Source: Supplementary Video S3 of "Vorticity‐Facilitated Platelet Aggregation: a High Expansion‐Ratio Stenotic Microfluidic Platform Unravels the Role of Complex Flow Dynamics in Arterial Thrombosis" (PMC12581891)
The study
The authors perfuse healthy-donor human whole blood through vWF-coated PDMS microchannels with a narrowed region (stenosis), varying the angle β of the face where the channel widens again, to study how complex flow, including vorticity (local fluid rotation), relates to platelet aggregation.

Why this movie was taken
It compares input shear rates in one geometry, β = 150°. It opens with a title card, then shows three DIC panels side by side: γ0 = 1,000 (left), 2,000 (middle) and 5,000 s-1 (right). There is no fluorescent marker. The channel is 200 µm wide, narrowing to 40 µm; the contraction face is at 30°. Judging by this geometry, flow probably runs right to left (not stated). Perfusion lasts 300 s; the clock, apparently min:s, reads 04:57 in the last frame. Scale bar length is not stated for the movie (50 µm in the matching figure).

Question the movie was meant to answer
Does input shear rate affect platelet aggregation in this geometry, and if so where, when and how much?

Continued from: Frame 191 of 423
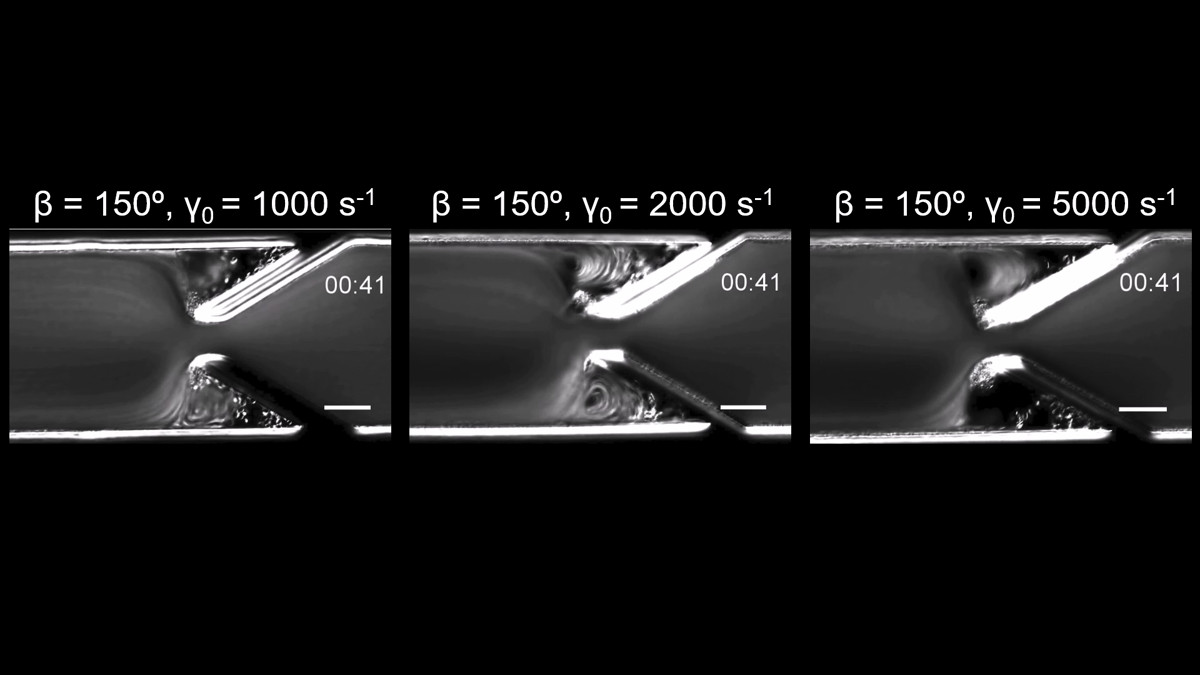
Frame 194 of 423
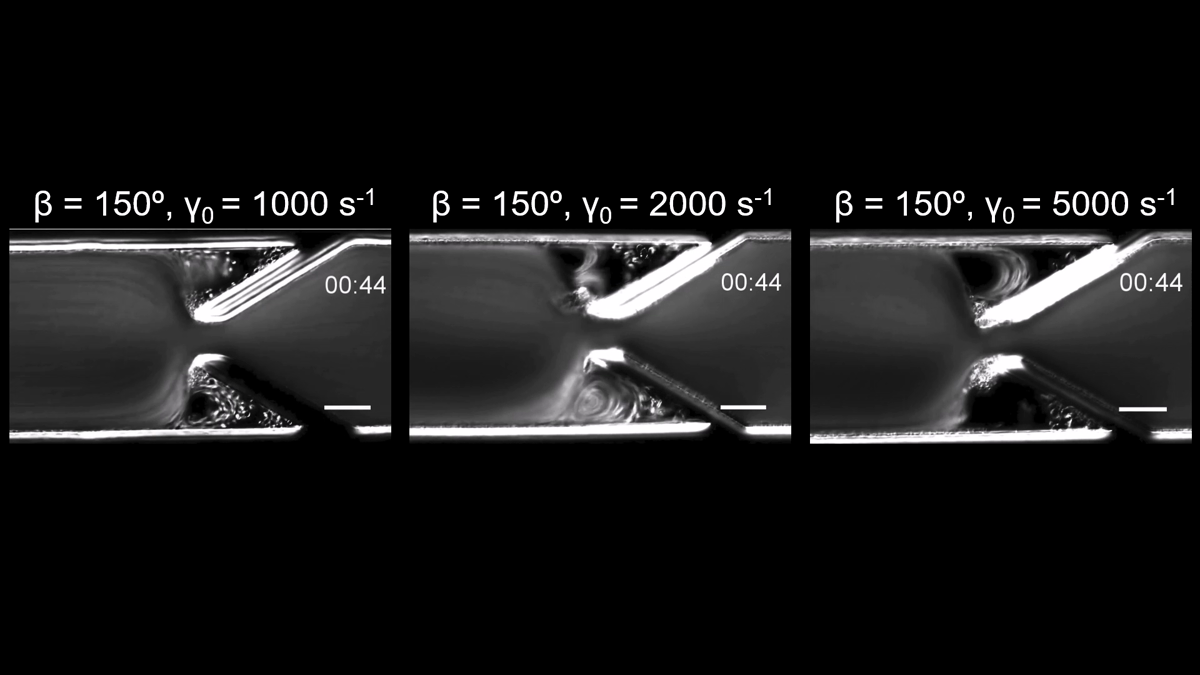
The platelet cluster at 2,000 s⁻¹ is holding on at the lip where it appeared abruptly a few seconds ago. It keeps its coarse shape from 00:41 to 00:44 and perhaps extends slightly downstream along the edge of the jet, so the material swept to this corner has lodged rather than passed on. The corner is sheltered from the fastest flow, which may give αIIbβ3 time to secure it. The small piece left on the opposite tip neither regrows nor detaches, so the earlier loss has not yet been replaced.

The eddy beside the larger cluster loses most of its visible cells by 00:44, leaving a narrow band of streaks close to the cluster. The mass could be diverting cell-rich blood away from the pocket, but a large aggregate is not required: one eddy at 1,000 s⁻¹ also develops a cell-poor core, with red cells circling around it, beside only a small granular patch of platelets.

At 5,000 s⁻¹ the bulky cluster persists beside its nearly empty pocket, with no clear growth.

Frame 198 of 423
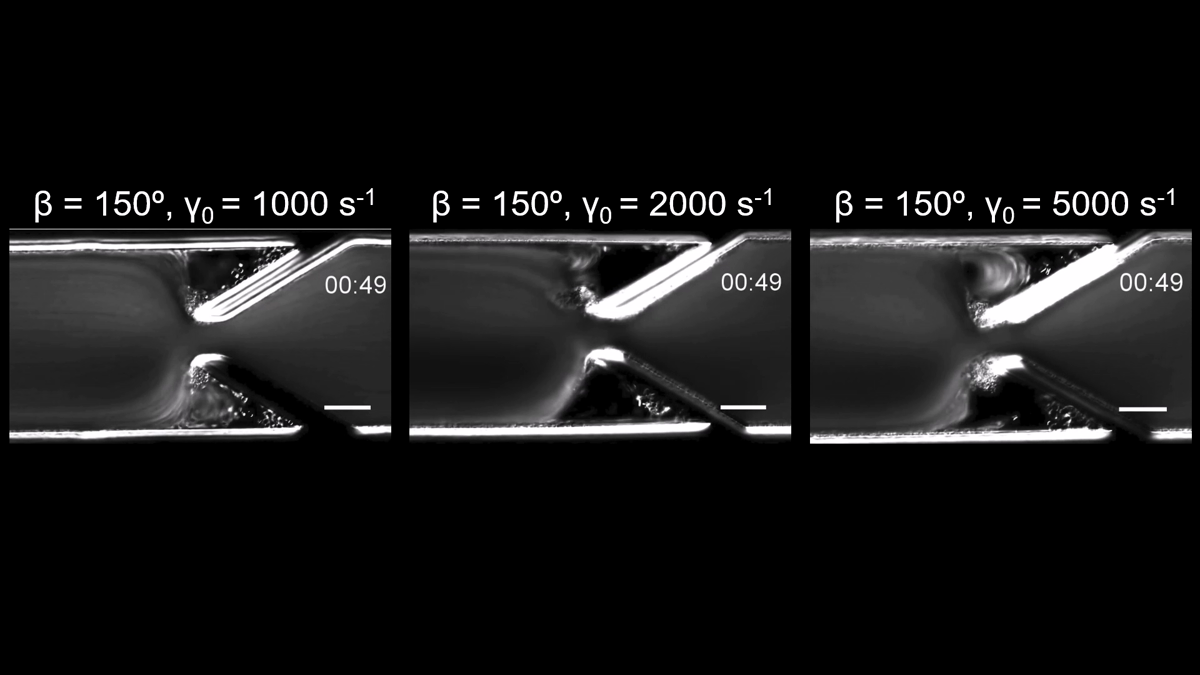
Red cells are clearing from a whole pocket at 2,000 s⁻¹ while platelets barely change. From 00:44 to 00:49 the eddy beside the lip that carries only a small remnant loses its cells from the core outward: the centre darkens first, the outer streaks thin, and only slow cells in the far corner remain. The edge of the jet then stands out as a sharp border from lip to wall. Probably plasma from the cell-poor layer near the throat wall feeds the eddy while circulating cells escape into the jet. This weakens my idea that a large cluster diverts cells. The pocket may still be rotating, since plasma alone leaves no streaks.

The coarse cluster on the opposite lip keeps its shape, strengthening the case for attachment. At 5,000 s⁻¹ one eddy core refills while the bulky cluster opposite persists. At 1,000 s⁻¹ one core refills as the other pocket thins, and the granular patches on both lips are now compact and distinct. Cell content thus fluctuates at every shear rate without a matching change in the aggregates.

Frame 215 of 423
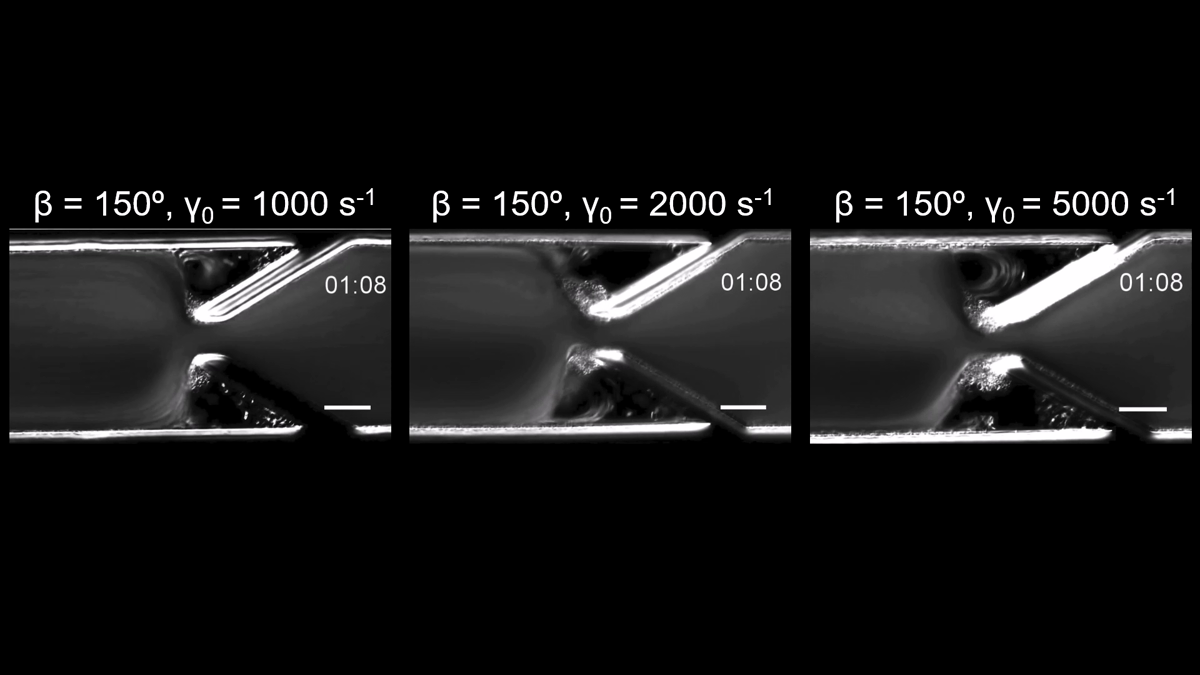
Platelets are probably re-forming an aggregate at 2,000 s⁻¹ on the lip that earlier lost most of its cluster. That lip still looks nearly bare at 00:52 as its eddy refills with cells, carries coarse grains by 00:55, and by 01:08 holds a clump reaching into the edge of the eddy. The site therefore stays adhesive after a loss, perhaps because leftover platelets and bound vWF recapture newcomers. The opposite cluster becomes a denser, rounded clump, so both lips now carry aggregates.

At 5,000 s⁻¹ the larger aggregate spreads downstream and widens, and by 00:59 its jet-facing side forms a smooth curved border that tapers downstream. The flow probably shapes this face, adding platelets along the shear layer or pressing or stripping them back. The smaller opposite cluster broadens too and reaches around the tip to the throat side, so growth here keeps pace with the regrowth at 2,000 s⁻¹.

At 1,000 s⁻¹ the patches on both lips persist as small, compact granular aggregates, even as one pocket loses most of its circulating cells. Low shear therefore permits aggregation at the same site, but less of it.

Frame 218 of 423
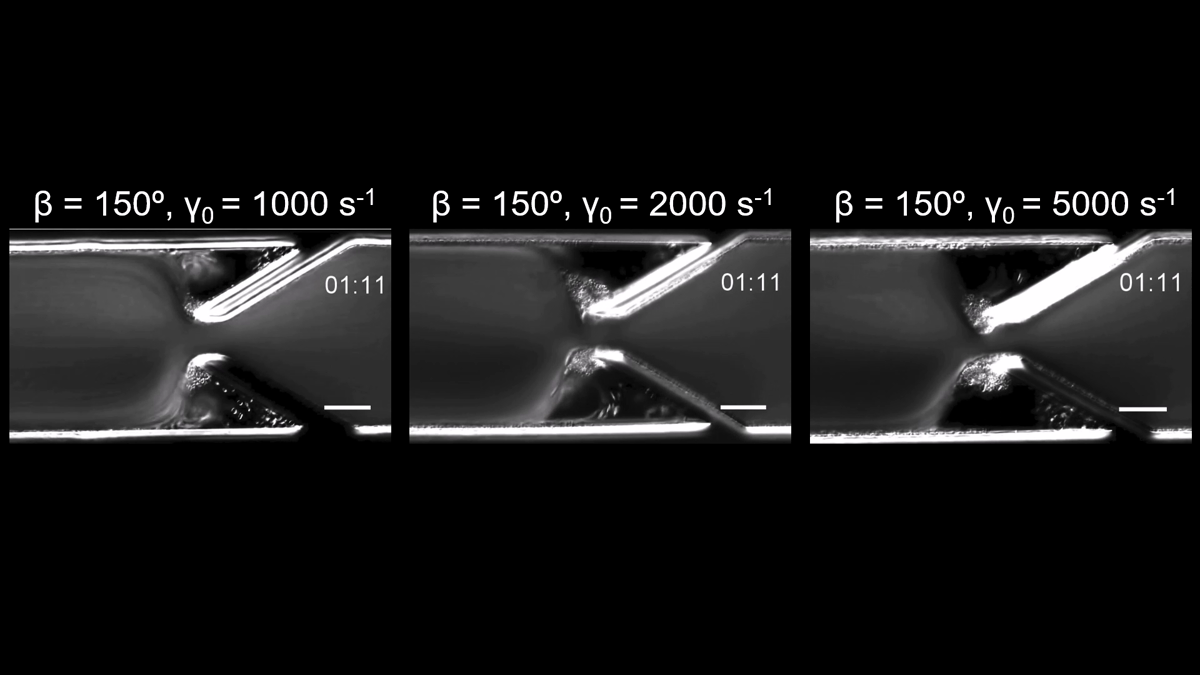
The platelet aggregates hold at every shear rate for these three seconds, while the eddies beside them exchange red cells much faster. At 5,000 s⁻¹ one eddy loses nearly all its circling cells by 01:11, yet both tip clusters stay. At 2,000 s⁻¹ one pocket empties within about a second and regains a few streaks by 01:11. The opposite clump looks looser and more spread at the end, but a focus change could explain that, so I would not call it growth.

At 1,000 s⁻¹ cells re-enter both eddies, filling one dark core and forming a small swirl near the wall in the other pocket. The granular patches on both lips keep their place and size as the red cells return. They are less bulky than the aggregates at 5,000 s⁻¹, so low shear seems to permit attachment at the same site but limit build-up so far.

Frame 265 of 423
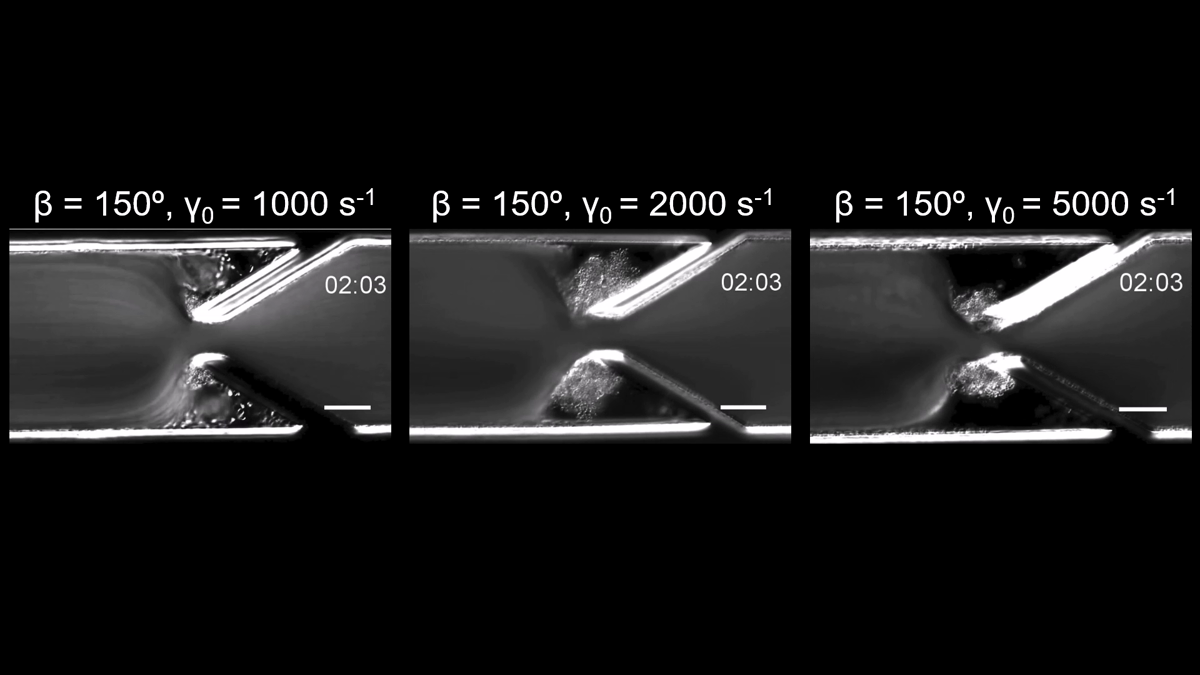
Platelets at 2,000 s⁻¹ have built large aggregates on both lips, overtaking those at 5,000 s⁻¹. Their combined area roughly doubles from 01:20 to 02:03, and they spread deep into the pockets, one nearly to the side wall. Their jet-facing sides stay smooth while the sheltered sides are loose and granular, so platelets probably add where drag is low, with αIIbβ3 linking newcomers. Red cells circle in one pocket at 01:20; by 01:37 little motion is left there beyond brief streaks in the corner between aggregate and side wall, so the mass may have displaced or confined that eddy.

At 5,000 s⁻¹ both clumps also grow, but more slowly, by perhaps half. From about 01:27 the jet edge beside the smaller one bends and curls while that clump keeps changing outline, then broadens again by 02:03, suggesting that repeated loss or reshaping offsets part of the capture. At 1,000 s⁻¹ compact platelet patches sit on both lips while red cells repeatedly leave and re-enter the eddies beside them.

This corrects my earlier idea that higher shear simply speeds accumulation: so far net growth is greatest at the intermediate rate.

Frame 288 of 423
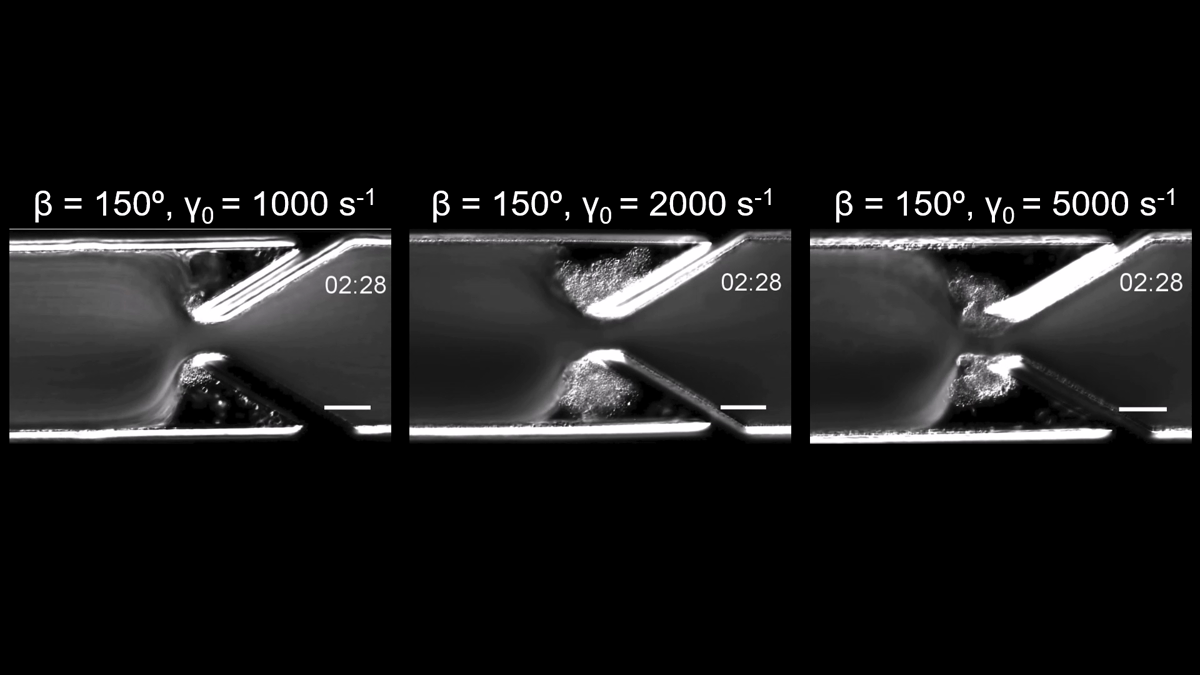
Platelets at 2,000 s⁻¹ are now extending their aggregates back into the shelter of the lips rather than out into the jet. From 02:07 to 02:28 one clump spreads along the lip's downstream face toward the corner, while the opposite one fills in behind its lip. Their jet-facing sides stay comparatively smooth, so drag probably limits outward growth while platelets can still join on the sheltered side, or the flow pushes loose material back.

At 5,000 s⁻¹ both clumps keep changing outline but are larger by 02:28, continuing their slow growth. The jet edge beside them deforms around 02:16, and one clump becomes looser and pushes granular material over its tip toward the throat, into the fastest flow, where it is most exposed to drag.

At 1,000 s⁻¹ both lips hold small, stable patches that barely grow. One pocket loses its circulating cells by 02:24 with its patch intact, so losing visible eddy cells does not require a large mass, which weakens my blockage explanation at 2,000 s⁻¹.

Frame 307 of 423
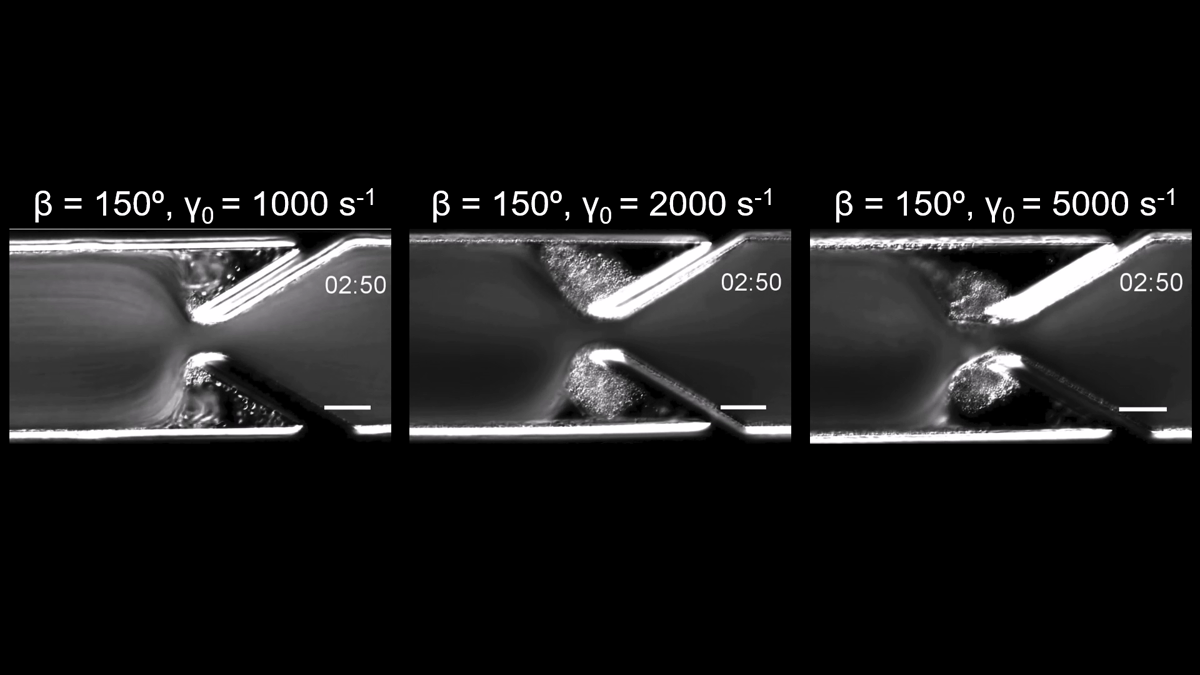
Platelets at 5,000 s⁻¹ are now holding a denser aggregate on one lip. From 02:28 to 02:50 its loose, irregular clump becomes a rounded mass with a smooth, curved face toward the jet, and it keeps that form from about 02:43. Added platelets, compression by flow or contraction of the clump could each explain this. The opposite clump stays ragged and changes outline, apparently bulging toward the throat around 02:38 before its jet-facing side flattens, so drag probably still limits it.

At 2,000 s⁻¹ one aggregate now runs along the jet boundary from lip to near the side wall, while the corner behind it is clear again. This corrects my last note: its spread into the shelter was not lasting, so that part was probably loosely held and flow-shaped. The opposite aggregate changes little.

At 1,000 s⁻¹ red cells refill both pockets within seconds and circle beside intact, small platelet patches. Renewed eddy supply therefore brings no obvious growth, which suggests that capture or bond stabilisation, rather than cell delivery, is limiting there.

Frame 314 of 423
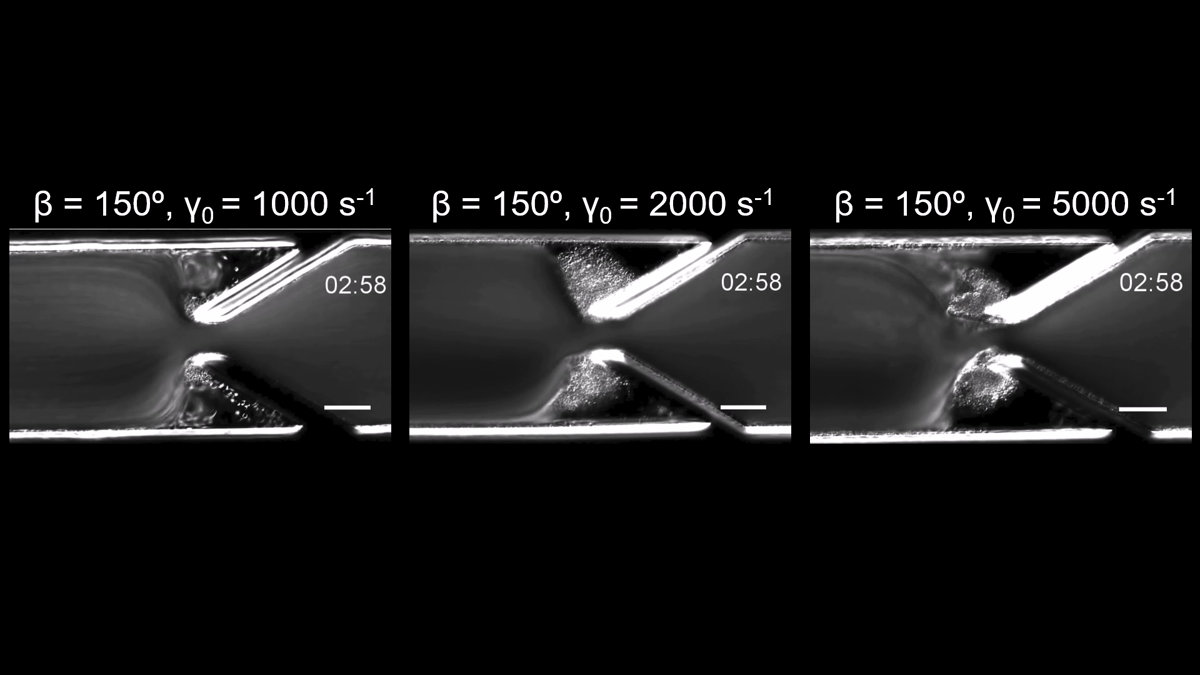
Platelet aggregates at 2,000 s⁻¹ are being reshaped by the jet rather than simply growing. On one lip, the mass that had reached nearly to the side wall draws back by 02:58, leaving a straighter, sharper edge against the jet. On the opposite lip, the rounded clump spreads downstream along the jet boundary around 02:54, then becomes a tapered wedge with a smooth, curved face. Loosely held outer platelets have probably been stripped or pushed back while a firmer αIIbβ3-linked core stays anchored, although contraction or a focus shift could contribute.

At 5,000 s⁻¹ the dense, rounded aggregate keeps its smooth face and the opposite clump stays ragged. The jet edge beside it curls again by 02:58, without clear net growth.

At 1,000 s⁻¹ one eddy core clears of red cells by 02:56 and partly refills two seconds later, while the granular patches on both lips keep their size. Even with blood circling right beside them, these small aggregates remain stable but do not expand.

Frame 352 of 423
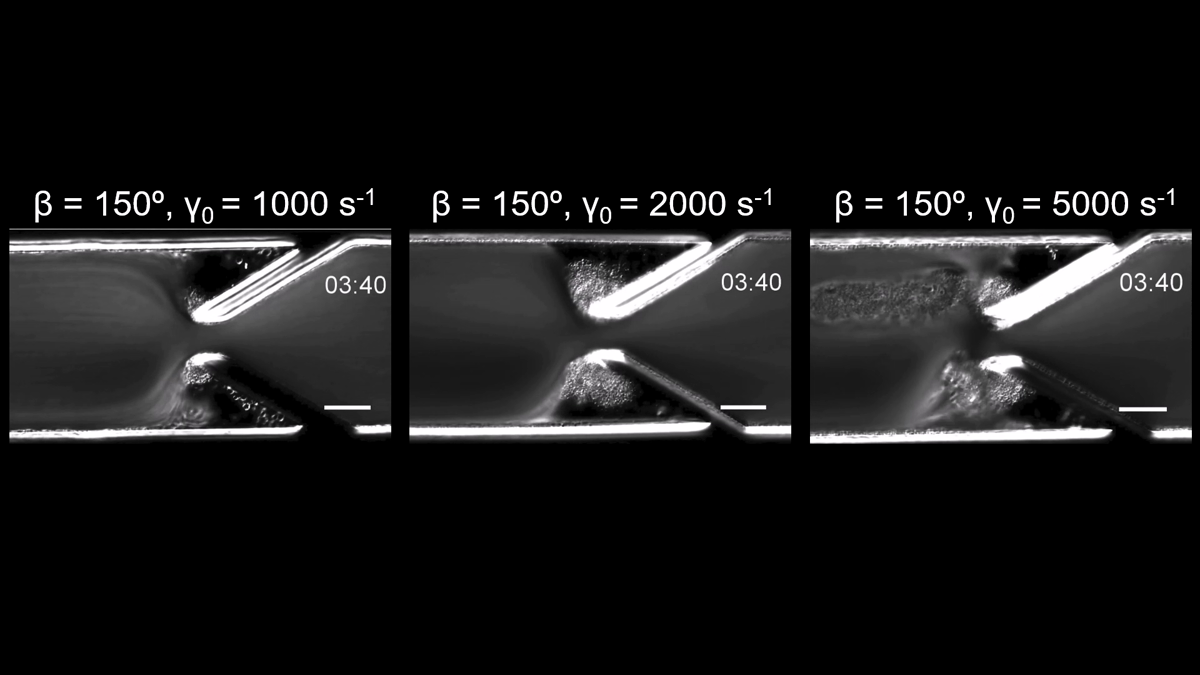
Platelets at 5,000 s⁻¹ have abruptly formed the largest aggregate so far, but it is unstable. Between 03:00 and 03:01 one lip's ragged clump gains a long granular tail downstream, within a single second; by 03:12 its head also bulges toward the jet. The tail is gone by 03:21. At 03:26–03:27 the bulging part of the head disappears, and a thicker granular mass appears farther downstream with blood passing on both sides, joined to the lip by a darker strand. The head material has probably been torn loose and stretched or carried downstream, then caught. It stays in place to 03:40, perhaps held by vWF on the floor or roof. Steps this fast point to movement of existing material or capture of whole clumps, more than single-platelet addition. The opposite compact clump bulges over its tip and gains a loose downstream extension by 03:40.

At 2,000 s⁻¹ one aggregate retreats toward its lip; the other shrinks until about 03:10, when red cells briefly swirl between it and the side wall, then regrows. At 1,000 s⁻¹ the patches remain small.

The intermediate rate's lead was thus temporary: high shear adds steadily, then produces extensive but easily shed aggregates.

